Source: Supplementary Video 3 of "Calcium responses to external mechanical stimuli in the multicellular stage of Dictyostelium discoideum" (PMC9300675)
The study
The authors use genetically encoded fluorescent calcium sensors to follow cytosolic calcium in the social amoeba Dictyostelium as starved cells go from single cells to multicellular structures, and test which calcium sources are used.

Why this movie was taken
It is the second half of a long overview recording of development (Movie 2 is the first half). Cells express GCaMP6s (green, brighter when calcium rises; thicker tissue can also look brighter). No mutation or drug is stated; presumably wild-type AX2. For this type of imaging, the methods describe starved cells on water agar under liquid paraffin at 22 °C. Left: transmitted light (DIC). Right: GCaMP6s by epifluorescence, same field. The printed clock is hours:minutes:seconds after starvation, from 07:00:00 to 23:58:00. The caption gives 20 s acquisition intervals, but the file seems to show fewer time points, so use the clock. Scale bar 1 mm. The caption says the period includes mounds, fingers, slugs and fruiting bodies.

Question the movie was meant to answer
How do the shape of the cell groups and their calcium signal behave over this part of development?

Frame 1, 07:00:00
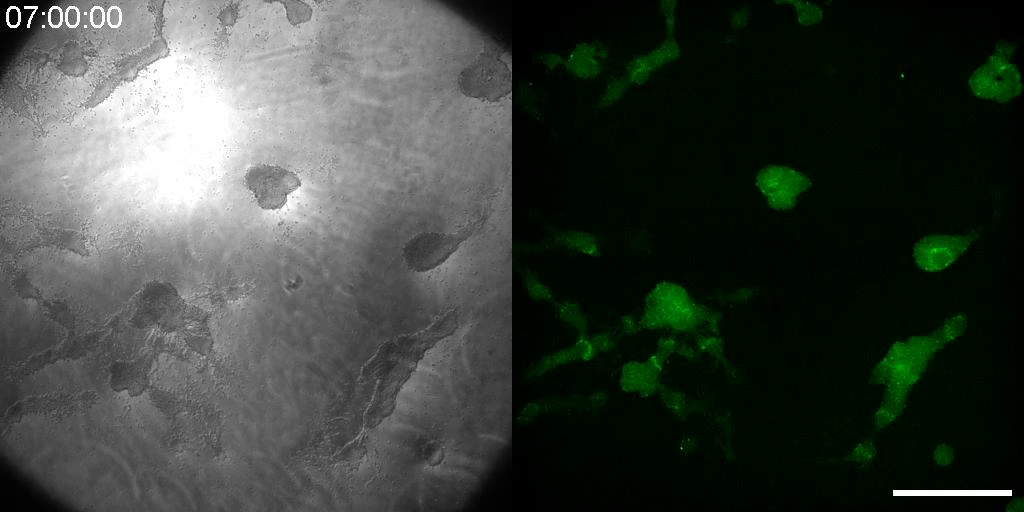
Starved Dictyostelium amoebae build a multicellular body by gathering rather than dividing. Cells relay pulses of extracellular cAMP through the receptor cAR1, crawl up each passing wave, and adhere head to tail into streams that feed a mound. In the mound, prestalk and prespore cells differentiate and sort, and a tip forms that normally leads the finger, the slug and finally the stalk and spore head. From other work, cAMP stimulation also raises cytosolic calcium, through influx and release from internal stores, so GCaMP6s can report when cells are being excited. This recording asks whether that calcium signalling persists, and in what pattern, as the groups change shape.

At 7 h the population is in late aggregation, moving into the mound stage. Some groups are already compact and lobed, while others still draw in tapering or branching streams, and loose cells linger around them, so the territories are not synchronised. No group shows a clear tip yet. GCaMP6s signal fills aggregates and streams, with brighter patches at some stream junctions and within one tailed mound. These could be cells caught at high calcium or simply thicker piles of cells; one frame cannot separate the two, nor show whether waves are passing.

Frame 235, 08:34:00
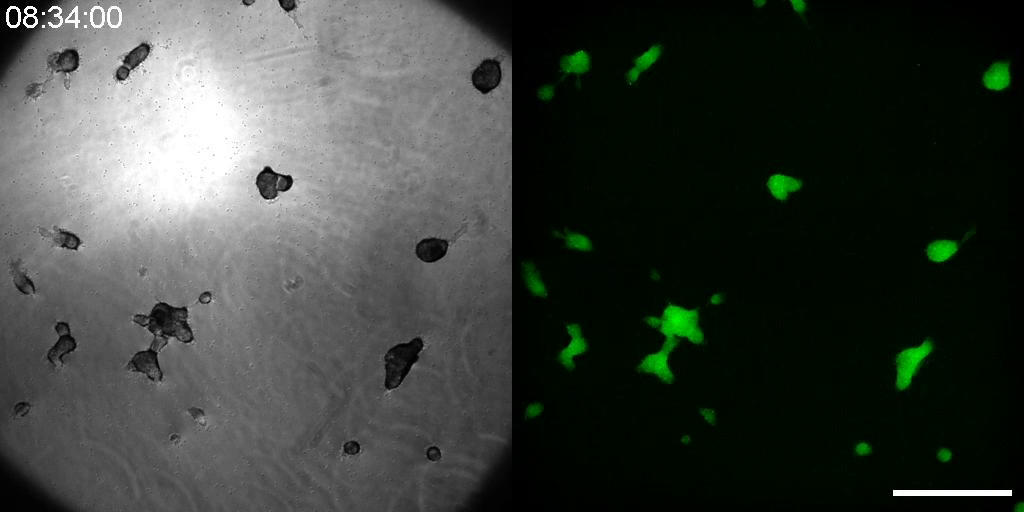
The population finishes gathering while its calcium waves die away. At first bright GCaMP6s bands sweep the aggregates and streams again and again: one mound flashes at 07:08 and 07:18, the tailed mound at 07:10 and 07:20, without the tissue changing shape. Here the field is sampled only every 2 min, but the closer 20 s recording of the same branched complex shows rings widening through the mound and bands running along its streams about every 4 min, close to the cAMP period reported for AX2 streaming aggregates (PMC6478855). Cells are therefore probably excited by each relayed cAMP pulse. The flicker weakens after 07:50 and is mostly gone by about 08:05; later brightening is single flashes in small groups.

The loss coincides with compaction. Streams thin and break, some pieces rounding into mounds of their own, and from about 08:00 the groups shrink in footprint and darken in transmitted light as cells pile upward, probably through stronger adhesion, myosin II tension and a forming sheath. The slow, even GCaMP6s brightening follows this and may be mostly thickness. The branched complex is still bridged, so how many bodies it will make is open.

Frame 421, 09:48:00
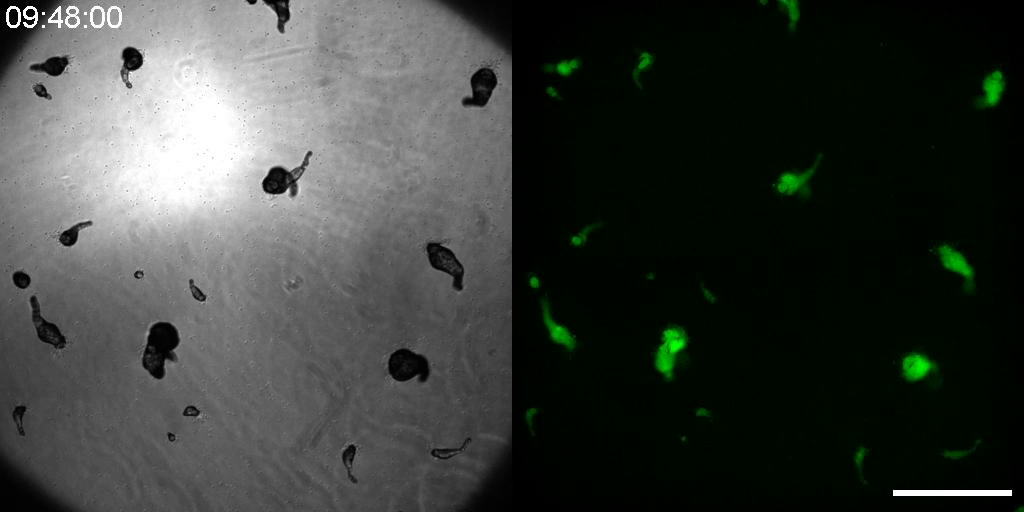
Most mounds now form tips and elongate into fingers, the step at which a small organising region takes over the group. In other work, prestalk cells sorted to the tip emit cAMP pulses that draw cells behind them, while the sheath helps confine the extension. The central mound sprouts a protrusion by about 08:58 that lengthens into a thin finger; a second, shorter projection beside it could mean two competing tips. Small mounds also begin to elongate within the following half hour, so tip formation needs no large cell number, although a few stay round. The branched complex shortens its bridge and draws its parts into one two-lobed mass. The elongated aggregate buds a blunt side tip by about 09:04 while its body is still rounding up.

GCaMP6s is brighter in mound bodies than in the thin fingers, which thickness, focus or expression could explain. The repeating bands of the aggregation stage have gone: apart from single flashes in a few small mounds at 08:40–08:50, brightness changes slowly. The dark streaks inside the large mound last some 25 min, so they are probably furrows between lobes rather than waves. Calcium excitation has thus become quiet while shape changes most, which argues against large repeating calcium waves driving tip formation.

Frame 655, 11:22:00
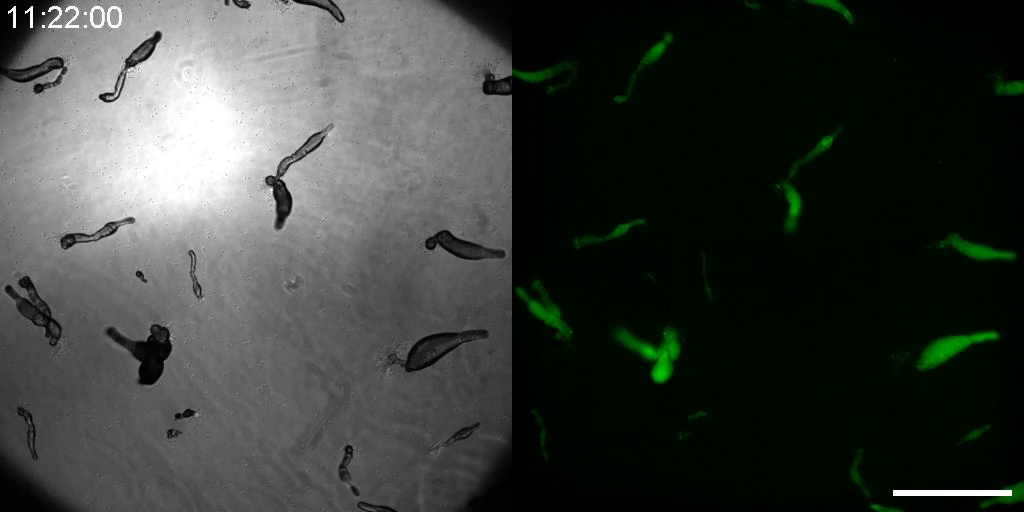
The groups now convert from tipped mounds into fingers and slug-like bodies, and the tips themselves become calcium-excitable. Three finger tips flash several-fold, each for a single 2 min time point: one at the upper edge at 09:54, the central thin finger and a small finger near the lower edge at 09:56. The central finger's tip flashes again at 10:22. Their outlines do not jump, so thickness or focus is a poor explanation; the trigger is unknown. In other work anterior prestalk cells give stronger calcium responses than prespore cells (PMC11274586), which fits a response confined to the tip.

The large formerly elongated aggregate stretches into a broad finger by about 10:20, then tapers into a slug whose rear pulls off its old site, leaving loose cells and perhaps sheath. Most others lengthen more than they travel. The central mound divides into a thin, narrow-necked body and a thicker one diverging from a shared base, as when a tip fails to suppress rivals, and the branched complex pushes out several protrusions. The thin necks might be stretched tissue or early stalk. The central mound's dark round part looks dim around 10:34–10:50 and bright by 11:06; lifting out of focus could explain this slower change as well as calcium.

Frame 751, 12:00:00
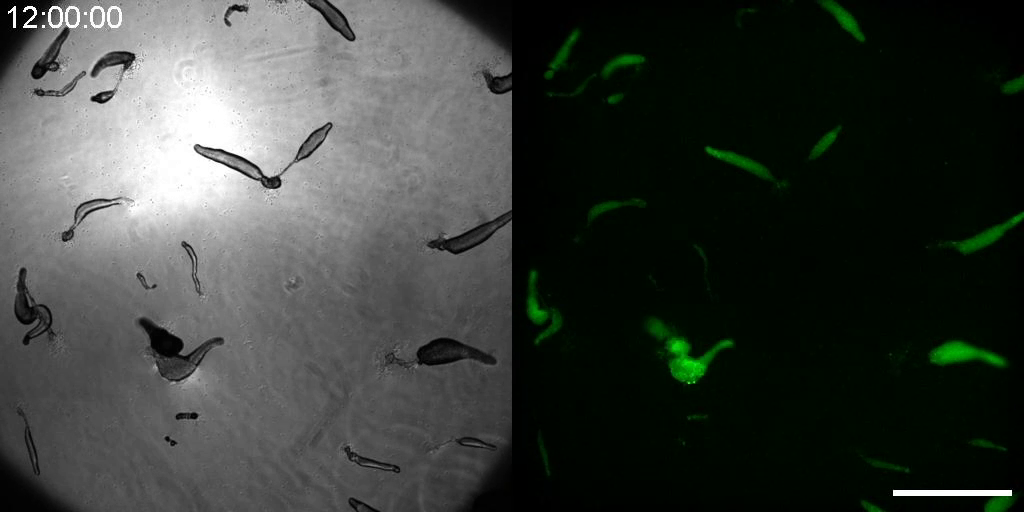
Slugs and fingers are now swinging, lying down and pulling their cells forward, so the change is more posture and stretching than travel. The central mound's thicker body sweeps around its base and, by 11:48, lies out as a long slug. Its sister's neck thins to a thread although tip and base barely move, so the neck's cells have probably drained into the swollen front, leaving mostly sheath or a few cells. This favours stretched tissue over stalk, without excluding stalk. Another long-necked group also separates into two masses joined by a thread.

Between 11:58 and 12:00 the branched complex's dark round lobe turns into a broad, pale, sharply outlined body: probably an upright part that toppled and spread against a surface. In the same 2 min GCaMP6s rises across that body, with very bright specks. In other work, pressing on a slug raises cytosolic calcium, through both entry from outside and release from internal stores (PMC11274586), so contact is a likely trigger here; coming into focus could add to it. A small finger's tip near the lower right edge also flashes at 11:46 and is back by 11:48 with no visible shape change. The central slug dims as it flattens, supporting a thickness contribution to its steady signal.

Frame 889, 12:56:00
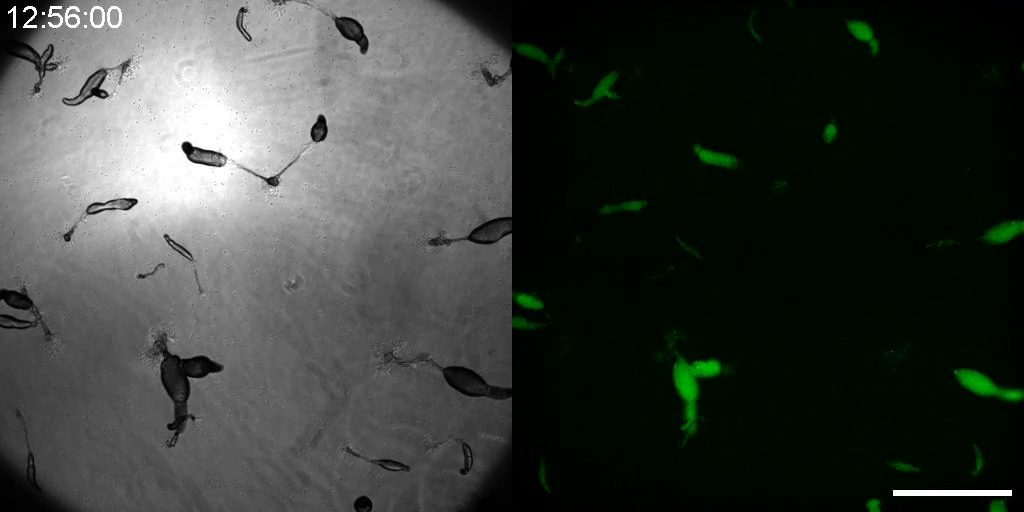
The groups now move from swinging in place to gathering their cells forward and leaving their bases. Slugs near the edges pull away from patches of loose cells, and many bodies become spindle-shaped with thread-like tails. Both central bodies shorten and thicken while remaining tied to their shared base by threads, which strengthens the idea of emptied, collapsed sheath over stalk. Their dark ends probably tilt upward; whether this begins culmination is unclear.

The branched complex's dark lobe lies out as a long finger by 12:10–12:18, looks like a compact ball at 12:28, probably because it reared upright, then leans across its sister and lies on the opposite side by 12:56. Its tip now overlaps a small neighbour, but fusion is not shown.

The sister body's overall GCaMP6s rise and nearly all its bright specks are gone by 12:02, although its pale, sharply outlined shape persists. A focus effect should have lasted as long as the shape, so a calcium rise of at most a few minutes after toppling is the best reading. No comparable flare is seen in the rest of the interval; thick bodies remain brightest, and no travelling wave is resolved.

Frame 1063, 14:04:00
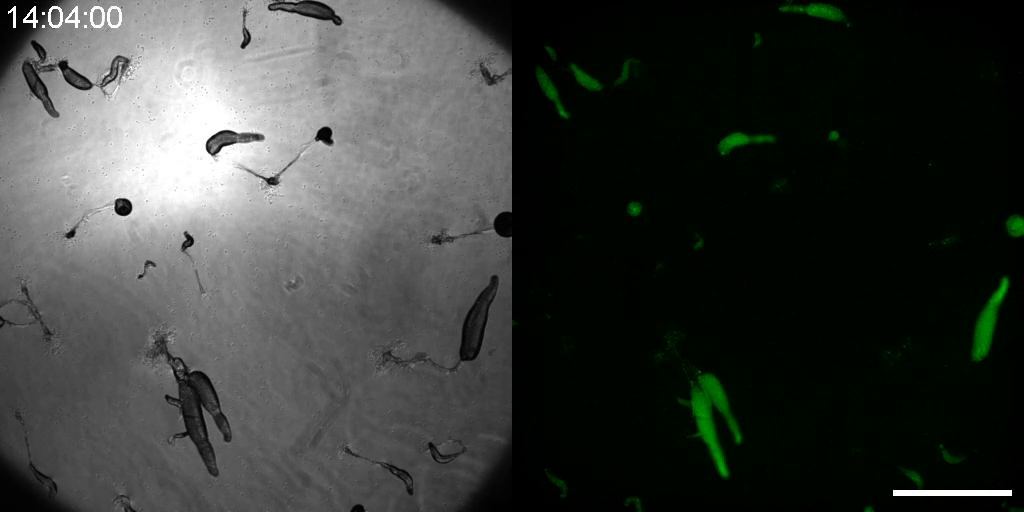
The bodies now finish drawing in their rears and reorient, and their paths diverge: some set off as free slugs, while others round up in place. The central slug shortens, lets go of its thread by about 13:18, then sends its tip out in nearly the opposite direction and stretches behind it. The thread stays behind as a thin remnant, further support for shed sheath over stalk. Bodies at the left edge leave similar empty strands. The branched complex resolves into two tapered slugs lying side by side without visible fusion, their rears pulling off the base; thin side projections remain on one, perhaps the small neighbour or minor tips.

The tethered slug to its left and one at the right edge become dark discs by 14:04. They have probably reared upright, perhaps to culminate, but earlier upright bodies toppled again.

GCaMP6s mostly follows thickness, with two brief exceptions. A small slug at the lower left edge brightens almost threefold at 13:44, just as its outline pales and splays, and is largely back by 13:46 although the splayed shape remains; this is probably another calcium response to touching a surface. A speck in the large right-hand slug's rear at 13:54 is gone by 13:56. No wave is resolved.

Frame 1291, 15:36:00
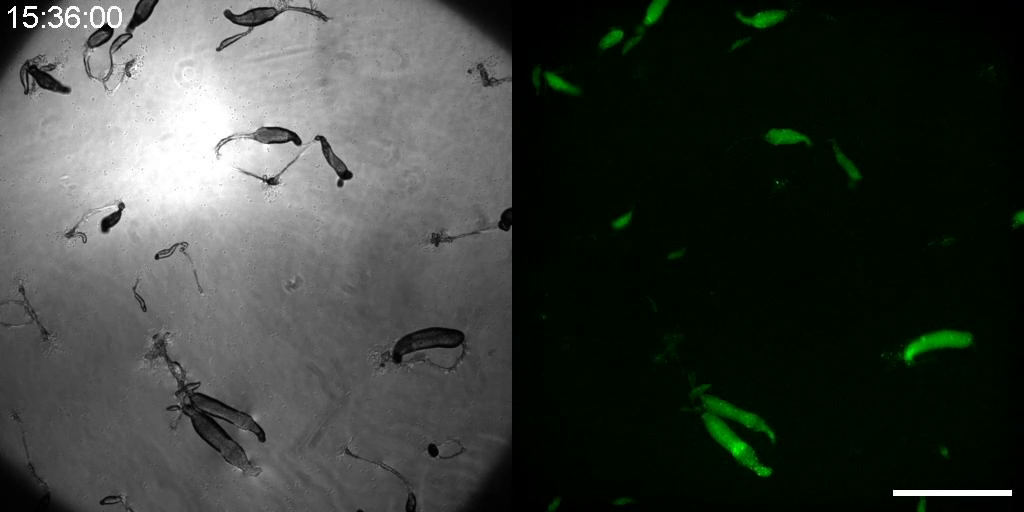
The slugs now give sudden calcium bursts, the clearest at 15:22. At that moment the fronts of both paired slugs flood with GCaMP6s signal, and their outlines abruptly turn pale, flattened and splayed, as if they had come down on a surface. The burst fades largely by 15:24, leaving bright specks and tips, while the flattened shape persists, so it is a calcium rise rather than focus or thickness. A patch behind the lower slug's front brightens afterwards, from about 15:32. The central slug roughly doubles at 14:38 and 15:22 and flashes more weakly at 15:04, each for one or two time points; its dark rim breaks as the body widens, though only slightly at 15:04. An upper-left slug does the same at 15:00. Mechanical pressure raises calcium in slugs in other work (PMC11274586), so contact or spreading is a likely trigger, though 2 min sampling cannot show which came first.

The slugs meanwhile search and migrate, and no stalk or spore head is recognisable. The large slug sweeps its front around onto its abandoned base; its narrow tip is brighter than its body for much of this time, from calcium, expression or tilt. The central slug advances about 0.2 mm, trailing a thin emptied tail. The left disc tips over and the central sister's ball extends, so their rearing was reversible.

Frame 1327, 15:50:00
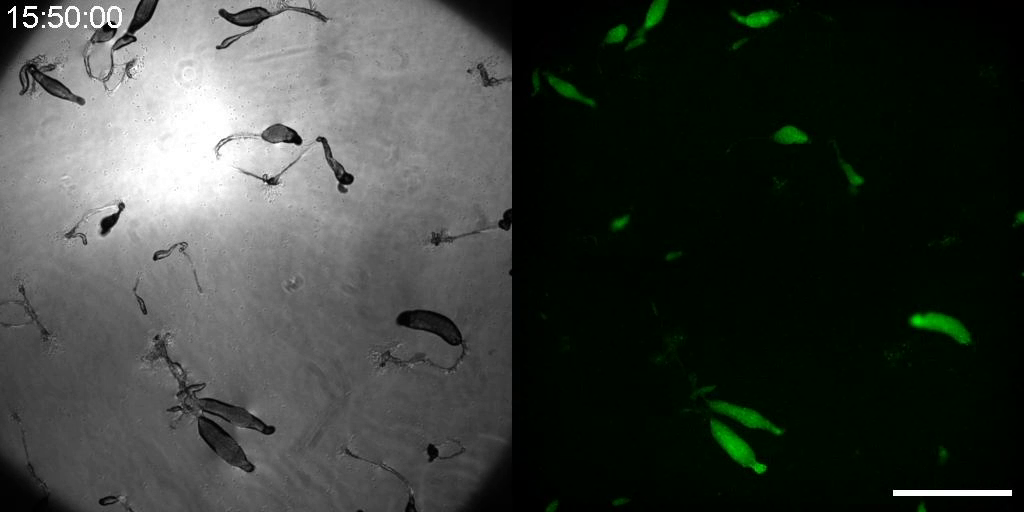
The slugs keep steering from a fixed rear, and brief whole-body calcium rises continue. The central slug's body nearly doubles at 15:40 and is at baseline by 15:42, its fourth flare in about an hour. A neighbouring body near the upper left edge flares about two and a half-fold at 15:48 and has faded by 15:50. In each case the body also changes abruptly in that 2 min step: it widens and its dark rim turns pale and granular. The new outline lasts while GCaMP6s falls back, so focus or thickness cannot explain the flash, and sudden contact with or spreading on a surface is its likeliest trigger. A calcium rise that itself makes the body contract or relax is the alternative; sampling cannot order the two. No other slug flares in the same frames, so there is no sign of a signal shared through the field.

The patch in the lower paired slug, which followed the earlier burst, spreads and fades by about 15:46. The large right-hand slug swings its tip off the old base and bends the opposite way by 15:44; its tip stays brighter than its body throughout, so calcium, expression or tilt all remain possible. The lower paired slug draws in its rear and thickens, and the central slug rounds up, but neither shows a stalk.

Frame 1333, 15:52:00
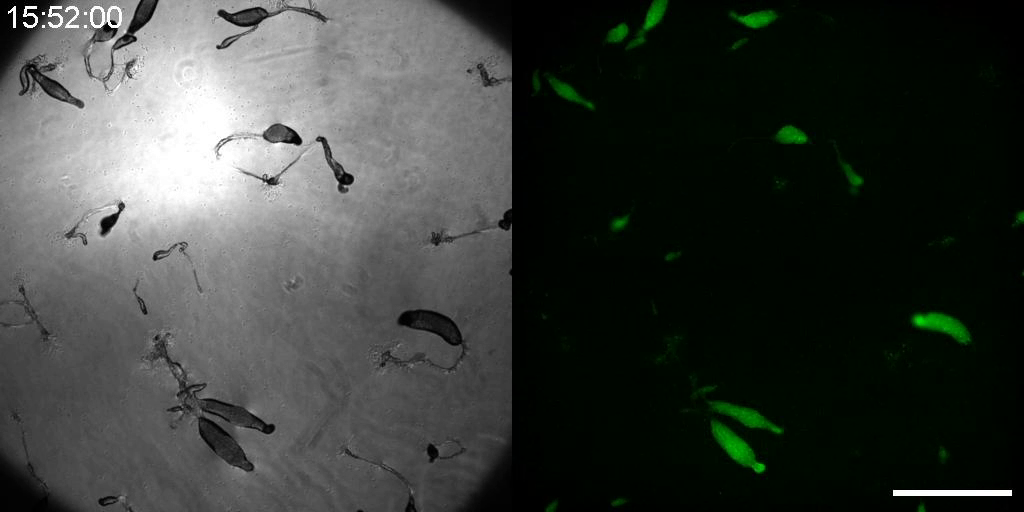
The slugs barely change over these two minutes, as expected for bodies that move by the combined crawling of many cells: at the speeds slugs reach in other work, they would cover only tens of micrometres in this time. The central slug's swollen body edges forward slightly, its emptied tail still trailing, while the paired slugs and the large right-hand slug hold their poses. None shows a stalk or spore head.

No new whole-body flare appears and no outline jumps. The bodies that brightened earlier stay near baseline while keeping their widened, paler shape, so their calcium rises were short responses, not a level set by the new shape. By contrast, GCaMP6s stays bright at the tips of the large slug and the lower paired slug. This signal outlasts the flares; in the lower paired slug it became prominent after the 15:22 burst, so it may be a slow recovery there, but higher calcium in prestalk cells, stronger sensor expression or a tilted tip would look the same.

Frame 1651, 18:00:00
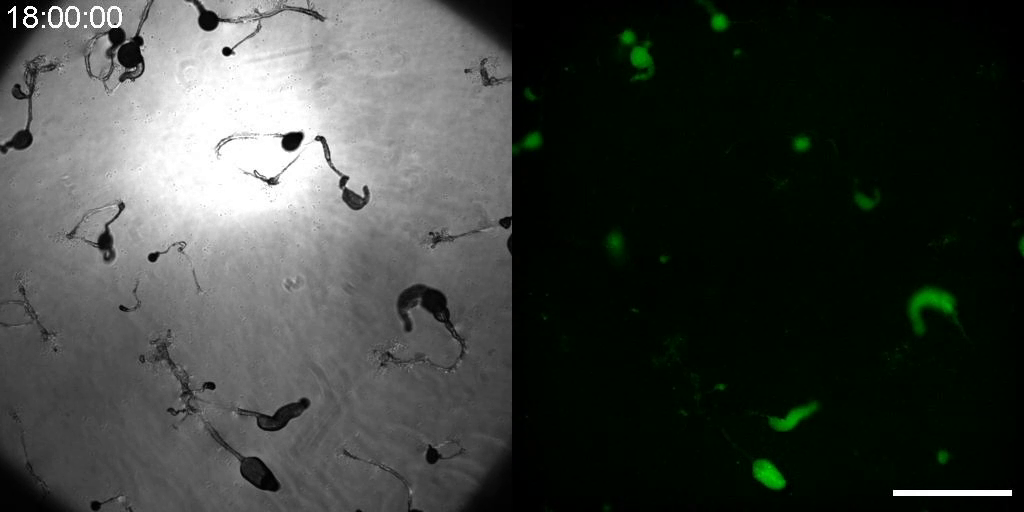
Development now splits: several slugs round up and stay that way, probably beginning to culminate, while the larger ones keep migrating. The central slug contracts into a dark ball by 16:36 and remains compact to 18:00. The upper-edge slug, its small neighbour and several other small groups do likewise. This outlasts most earlier rearing, but no stalk is clear, and a body lifted toward the viewer would look the same. The lower paired slug pulls free, its rear advancing more than its tip, so it shortens into a thick spindle and leaves a long, probably emptied sheath. Its partner contracts by 16:28 with its tip raised, then re-extends from the same front end, and the large right-hand slug curls into a hook.

Calcium flares continue until the bodies round up, then stop. The upper-edge slug doubles at 15:56 and again at 16:36, and the central slug rises about one and a half-fold at 16:10, each mostly recovered 2 min later. Each flare again comes as the body abruptly widens and pales, and the shape outlasts it, supporting contact-triggered calcium rises. After about 17:00 no comparable flare appears; balls may touch surfaces less, or their cells may respond less. The bright tips of the lower paired slug and then the large slug also fade, which argues against a sustained, tip-specific signal.

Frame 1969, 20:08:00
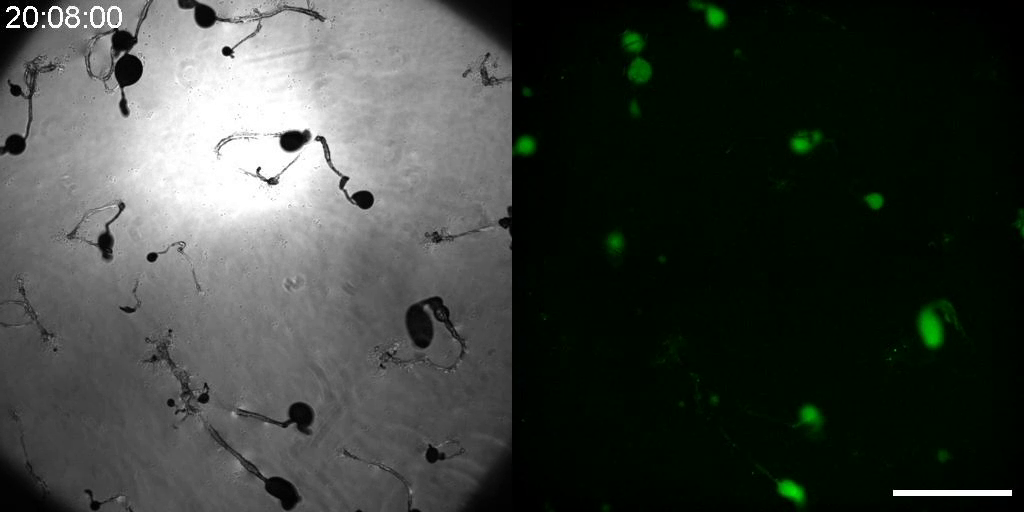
More bodies now shift from crawling to rounding up over a narrow tether or tip, consistent with early culmination, though no stalk or spore head is certain. The upper paired slug shortens from 18:22 and is a ball by 19:24. The central sister first swells beneath a thin, hooked tip, then the hook is drawn in or lifts, leaving a compact disc by 20:08. The large right-hand slug empties its bent rear into its front, becoming a thick oval on a thin tail, while the lower paired slug advances only about 0.2 mm.

The upper-left ball's lower projection straightens and thins to a neck with a small mass at its end: perhaps an early stalk, perhaps a stretched remnant. The central slug stays round but its tip extends and swings again, so rounding did not silence its tip.

GCaMP6s mostly follows this regrouping of cells. No body flares as a whole, even as slugs shorten and bend, so the large calcium rises of the slug stage have not returned. A bright speck in the upper paired slug at 18:42, gone by 18:44, is probably a local calcium rise.

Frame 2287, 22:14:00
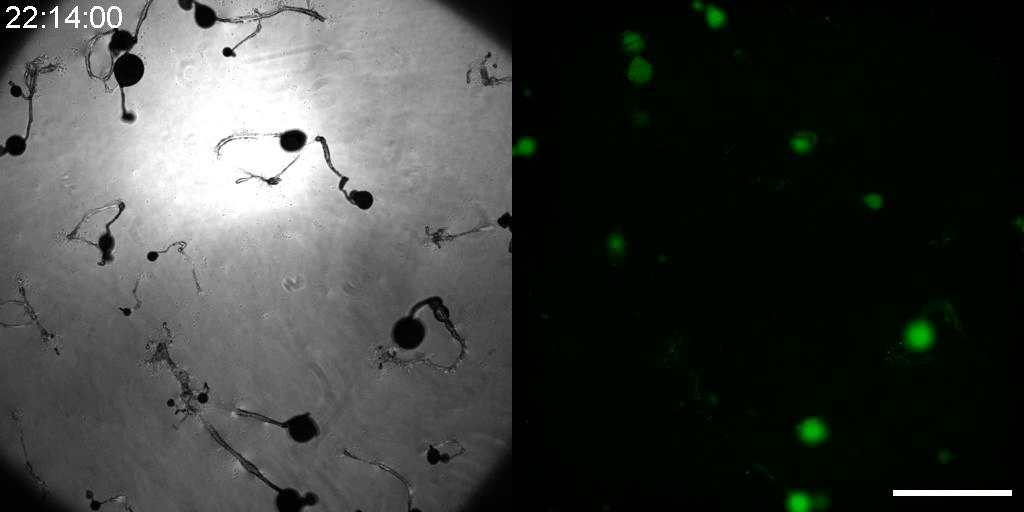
Rounding up now spreads to the largest bodies, which fits the transition from migration to culmination better than before, though no clear stalk and spore head is visible. The large right-hand slug contracts from an oval to a near-disc by 20:50, briefly shows a small projection around 21:32, and stays round while shifting about 0.1 mm by 22:14. The lower paired slug shortens into a ball while sending a blunt tip sideways. Its upper partner extends a tip for over an hour, then withdraws or lifts it by 22:14. Tips therefore remain active as cells regroup, probably through myosin-driven contraction and directed crawling. Crawling has largely stopped elsewhere.

The upper-left ball's neck lengthens slightly as its end mass shrinks to a knob, strengthening the early-stalk reading, but a stretched, emptying remnant looks similar.

GCaMP6s dims in that shrinking knob and follows tissue thickness in the rounded bodies. A speck among loose cells beside the large body is bright from 21:50 to about 21:58, flickering, and flares again by 22:08. It is probably one or a few cells with repeated calcium rises, so cells outside the bodies can still be excited. No whole-body flare appears, though 2 min sampling could miss one shorter than that.

